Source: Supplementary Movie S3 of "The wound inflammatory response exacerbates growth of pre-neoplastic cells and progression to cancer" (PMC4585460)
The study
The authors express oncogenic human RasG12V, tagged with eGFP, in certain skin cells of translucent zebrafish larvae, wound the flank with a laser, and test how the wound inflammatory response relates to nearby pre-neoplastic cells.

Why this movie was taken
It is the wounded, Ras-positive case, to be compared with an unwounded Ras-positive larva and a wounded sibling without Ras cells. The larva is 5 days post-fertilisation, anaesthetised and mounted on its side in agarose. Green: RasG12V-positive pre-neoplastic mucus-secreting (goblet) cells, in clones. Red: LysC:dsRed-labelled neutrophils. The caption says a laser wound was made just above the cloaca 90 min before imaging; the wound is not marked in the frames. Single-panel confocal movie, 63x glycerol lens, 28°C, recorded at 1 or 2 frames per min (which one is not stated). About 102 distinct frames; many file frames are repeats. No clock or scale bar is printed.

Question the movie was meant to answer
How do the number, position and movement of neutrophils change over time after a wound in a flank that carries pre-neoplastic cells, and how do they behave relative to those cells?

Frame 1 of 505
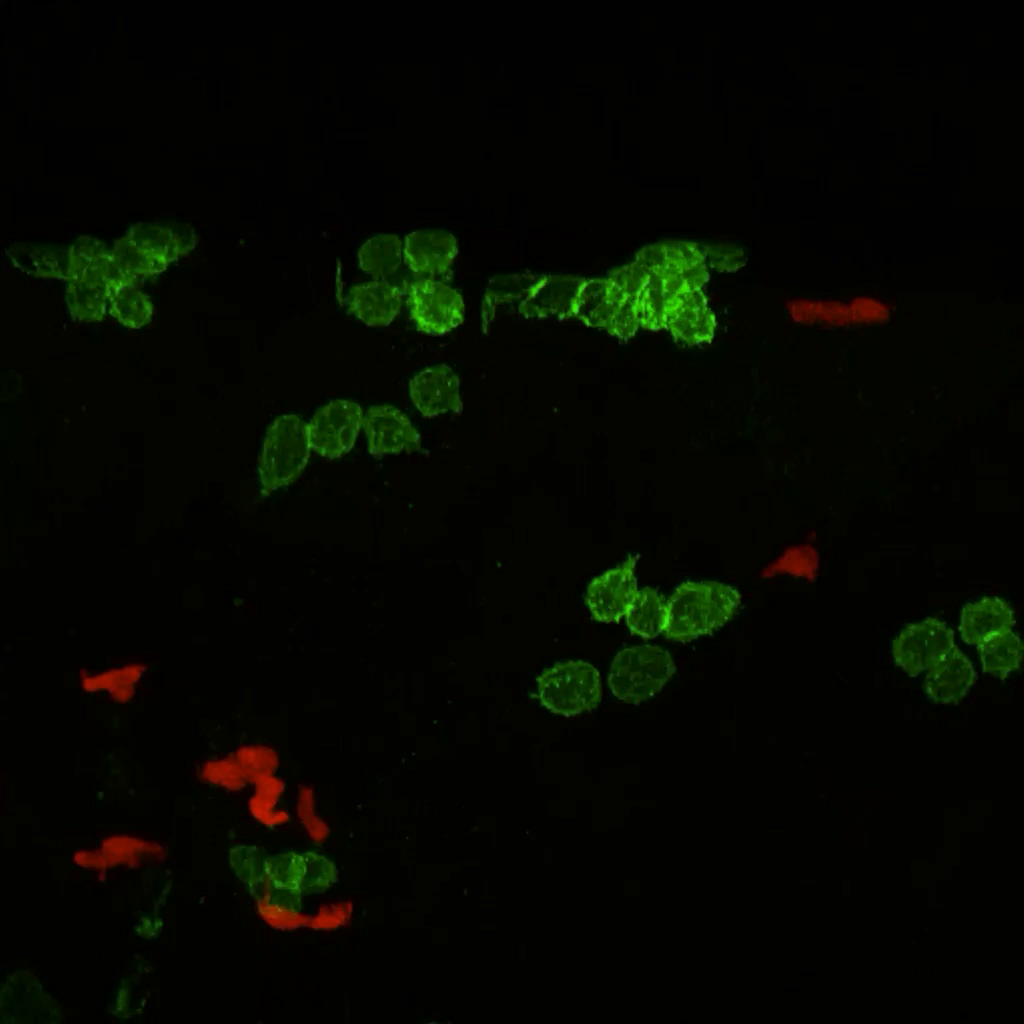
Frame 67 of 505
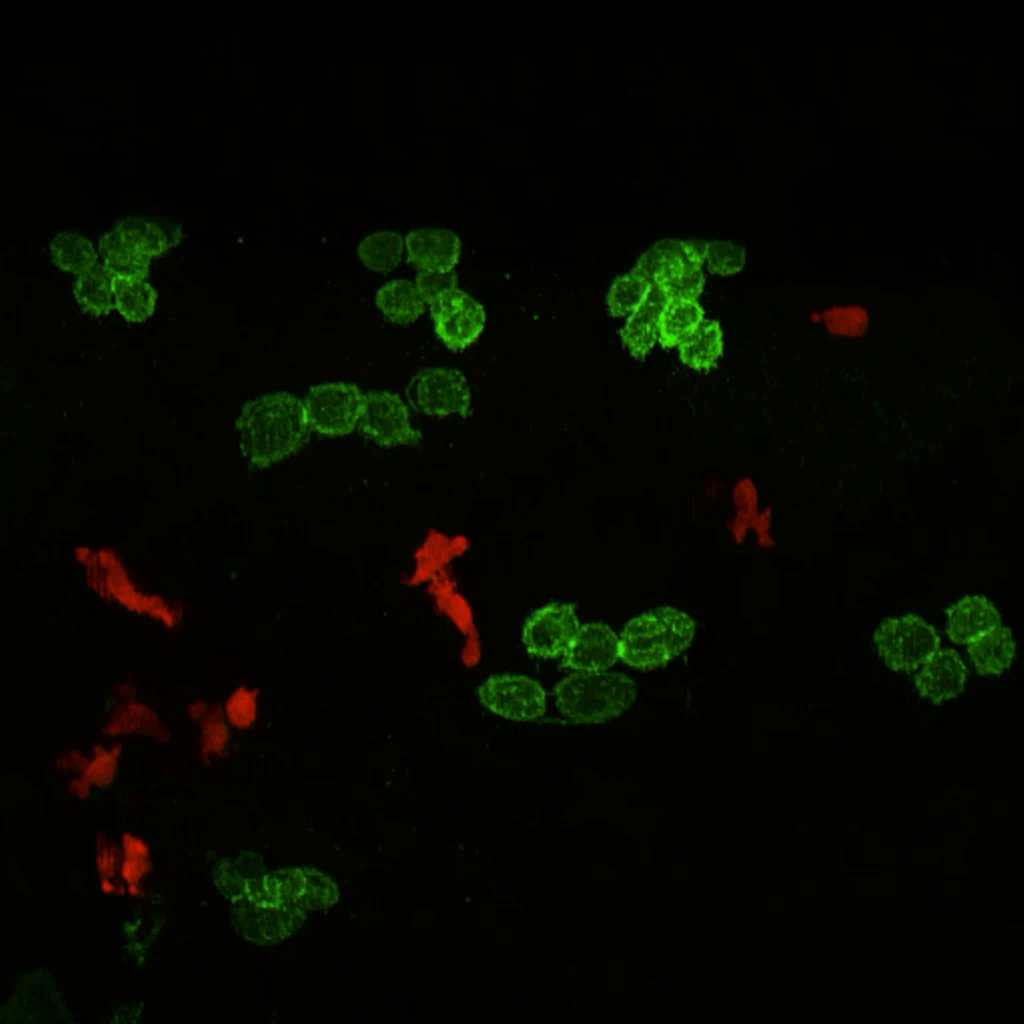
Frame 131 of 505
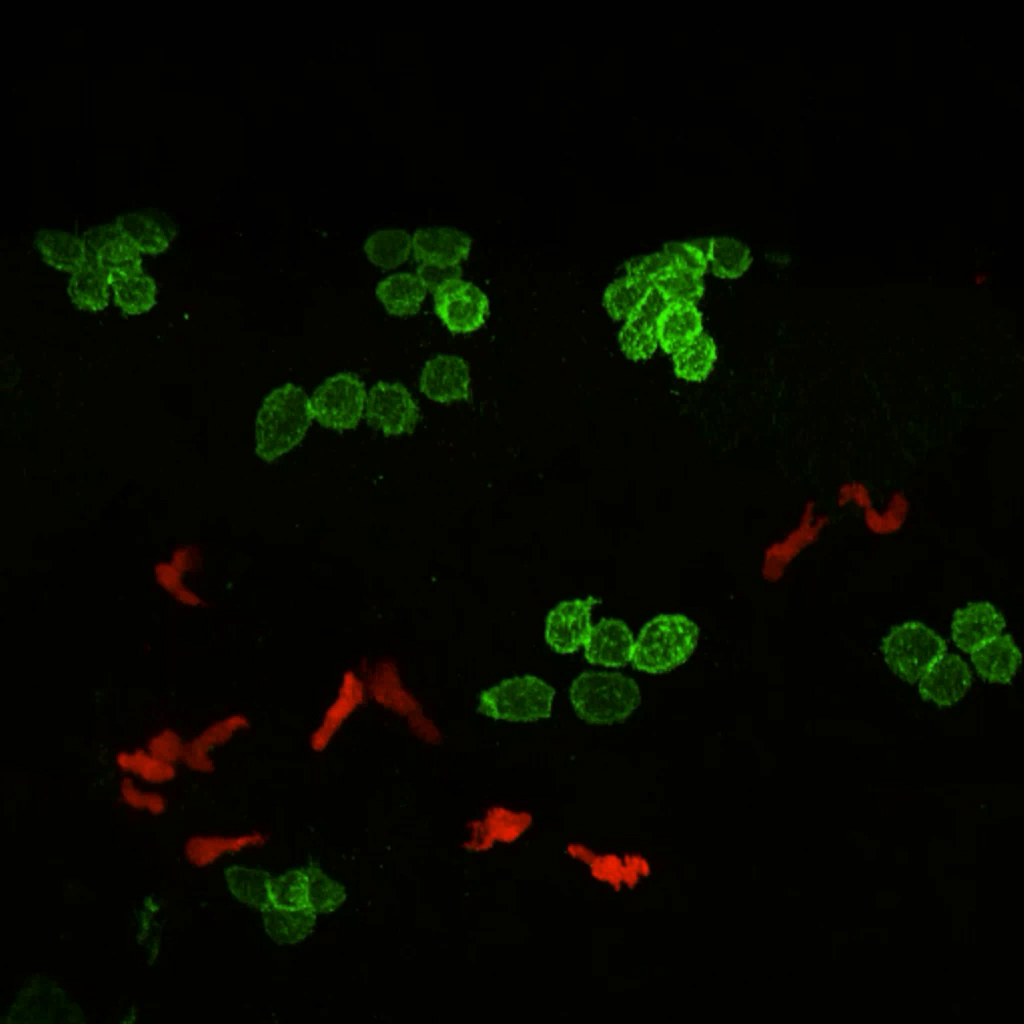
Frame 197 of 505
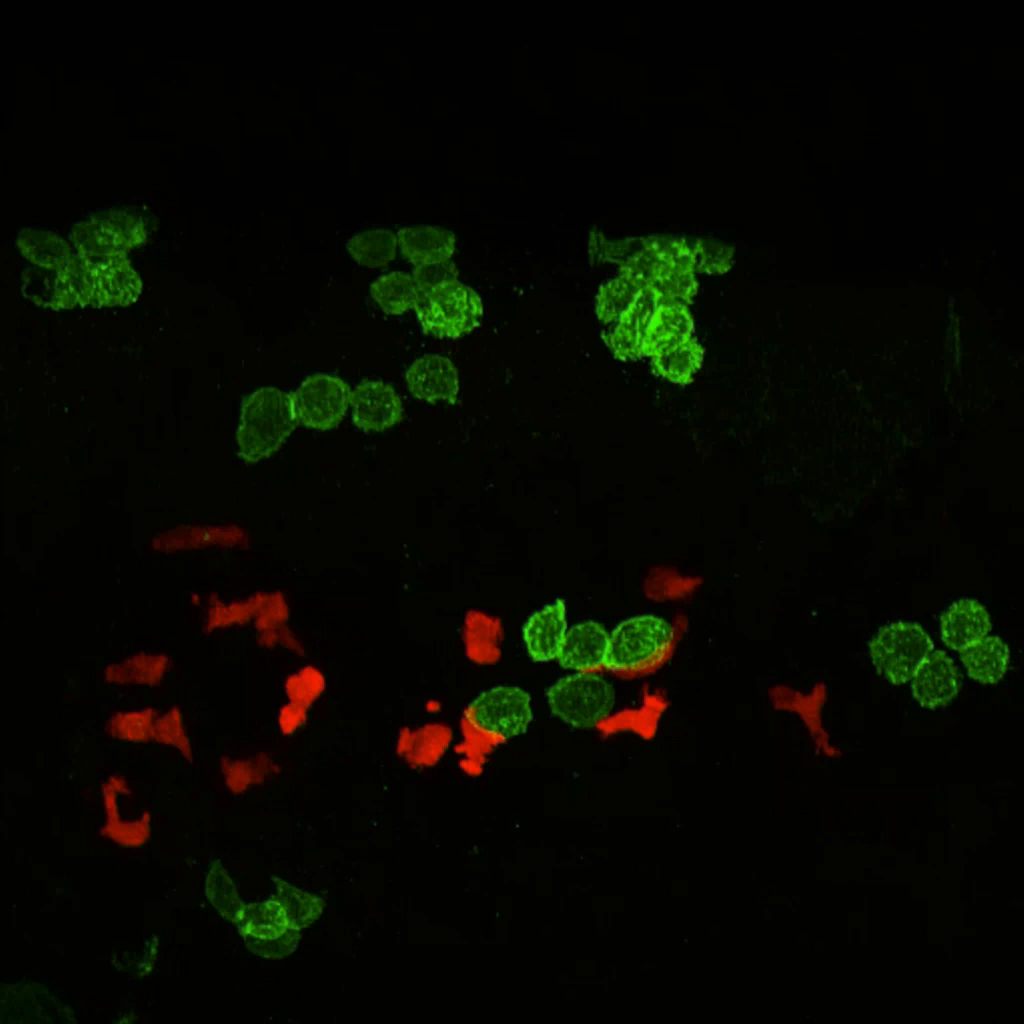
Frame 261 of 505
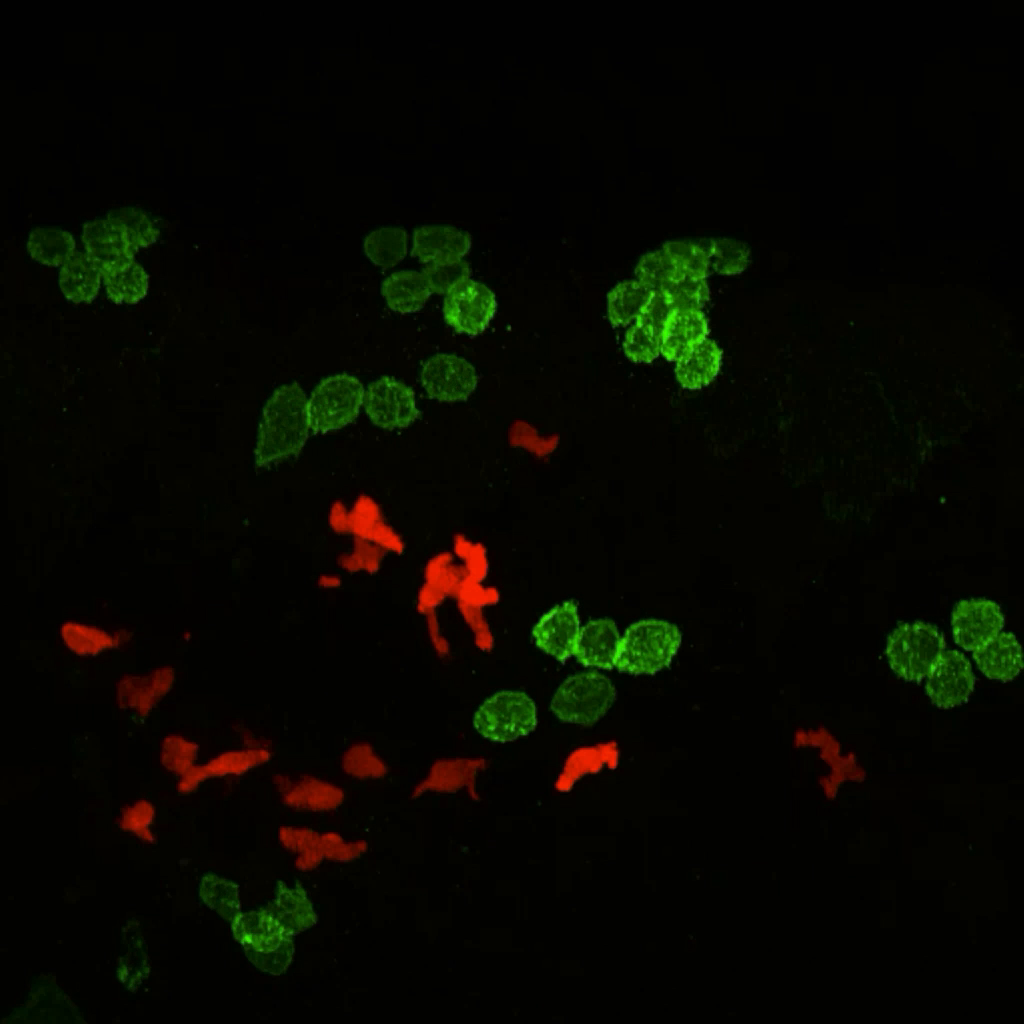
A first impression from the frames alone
The gathering grows and relocates from the small clone to the central clone rather than resolving at its starting site. Neutrophils begin near the small clone, then the main density moves beside the central clone while the total rises from about eight to about 25 and the occupied area spreads. Wound neutrophils are expected to reach a focus and later disperse; here entry continues during relocation. Inference: Ras clones may divert and renew a wound response, neutrophils may relay their own signals, or the wound may actually lie near the central clone and recruitment be late.

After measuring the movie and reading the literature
Neutrophils leave wound, regather between clones, not on them
In one wounded fish larva carrying Ras cells (1 of 1 such movie without drug), white blood cells rise more than three-fold and their densest crowd moves out of the wound into clone-free skin about 25 micrometres from the nearest Ras cells; why they gather there is untested.

Limits first. This is one larva and one off-clone cluster; cells were not followed from wound to cluster, and no death marker or non-oncogenic clone control exists. The cause of the relocation is untested.

The first reader saw neutrophils grow in number and move from a small clone to the central clone. Growth and movement are real; both addresses need correcting. Over 102 distinct frames, registered on the clones, neutrophil area rises 3.6-fold, about 7 to 28 cell equivalents, at all thresholds tried. Fig 2D marks the wound for this larva and tissue haze agrees: the first gathering is the wound, with the small clone at its edge. Wound content rises from 4 to 9.5 cells and falls to 5-6; outside, cells go from 3 to 23. Outside gain exceeds wound loss, so arrivals must continue (inference).

The late peak is in clone-free skin, 25 um from the nearest Ras cell, between clones. A disc there fills from 0 to 7 cells; one on the central clone rises from 0-1 to 2-3 and stays level. Just outside the wound late on, occupancy is 19.5% on clones and 43.2% at 24-38 um; in the middle third they were equal and early the clones were slightly ahead. The excess is thus late and mostly one cluster.

A small immobile red body is seen there from frames 222-232, and five cells crowd it by frame 281. Published zebrafish swarms form round a pioneer neutrophil (PMC8298094). Against seeding: some cells were already close, the crowd thinned at frames 381-391, and it re-formed about 14 um off.

The authors report diversion from wound to clones, using this movie. Support here: the Ras-free control keeps 66-86% of cells in the wound against 60 falling to 47% in this larva's first half, and steps of all outside cells lean weakly toward clones (0.15 +/- 0.06, 0.11 +/- 0.06). Against: no lean close to clones, and mid-movie steps point back toward the wound. The control has only 46 frames and may end before the main relocation. Late growth with concurrent entry and exit is ordinary (PMC8120001, PMC3413999).

Verdict: leaving the wound is the paper's message. Added here is that the late crowd sits beside clones, not on them; a secondary swarm is one possible reason. Test: wounded siblings with non-oncogenic eGFP clones, equal duration, with a cell-death marker.

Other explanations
1. Ras clones draw cells out of the wound (authors' reading) as the main cause: about 30%. FOR: in S2 most cells stay in the wound (0.66-0.86), and S3 is lower even over its first half (0.60 to 0.47), with a larger circle; contacts rise at clones; steps of all outside cells lean toward clones, mean cosine 0.152 +/- 0.060 (middle third) and 0.107 +/- 0.059 (last); inside the wound early 0.152 +/- 0.071. AGAINST: within 25-150 px of a clone there is no lean (0.075 +/- 0.072, 0.03 +/- 0.075); late density is not highest on clones; middle-third steps outside the wound go inward to the wound (outward cosine -0.181 +/- 0.061), not away. The step test uses nearest-neighbour linking in a crowd, with no positive control. A diffuse signal from clones on two sides is not excluded.
2. Ordinary resolution or anatomy with no clone role: about 12%. S2 has 46 frames; step sizes overlap S3's (37 vs 33-53 px), so if the interval is equal S2 ends before the main relocation (after about distinct frame 50). Its centroid also moved, up to 175 px, ending about 130 px away, within or near the wound. AGAINST: S2 fraction inside stays high.
3. Wound really at the later site: about 3%; Fig 2D and the haze contradict it.
4. Artefact (focus, drift, display): about 5% for relocation. Clone 7 green doubled early and mean red rose about 20%, so some early count gain may be depth or focus; thresholds and registration do not remove the result.

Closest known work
PMC4585460 (opened): the same movie; diversion from wound to clones. Left as new: timing, and the late peak lying off the clones.
PMC8298094 (opened, passages): nearest for the cluster. Zebrafish swarms form round a pioneer that stops and rounds up, transient or persistent, with debris, and a later recruitment wave; tailfin, no Ras. Left as new: only a possible example outside a flank wound among Ras clones.
PMC8120001 (opened, passages): more neutrophil-wound interactions at 4-6 h than 0.5-2.5 h; no rise in speed or directionality near Ras clones; wounds and clones studied separately.
PMC3413999 (opened, passages): neutrophils continue arriving after peak while others leave.
PMC6856356 (opened, passages): clustering then dispersal through Cxcr1/Cxcr2.
PMC3001901, PMC7372224 (abstracts only).

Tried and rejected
Wound at the later site: rejected by Fig 2D and haze. Drift and threshold: rejected by registration and four thresholds. Green masking of red: re-measured without green subtraction, off-clone peak kept. Entry route: image-border occupancy shows no single route. Step bias: mixed, not used to exclude attraction. Needed but not run (no analysis calls left): tracks from wound to focus, a spatial null for one focus landing off clones, a count of off-wound clusters in S2 (none noticed in 9 stills, a check, not measured). Cannot be run on these data: cell death, eGFP-only clones, equal-length control.

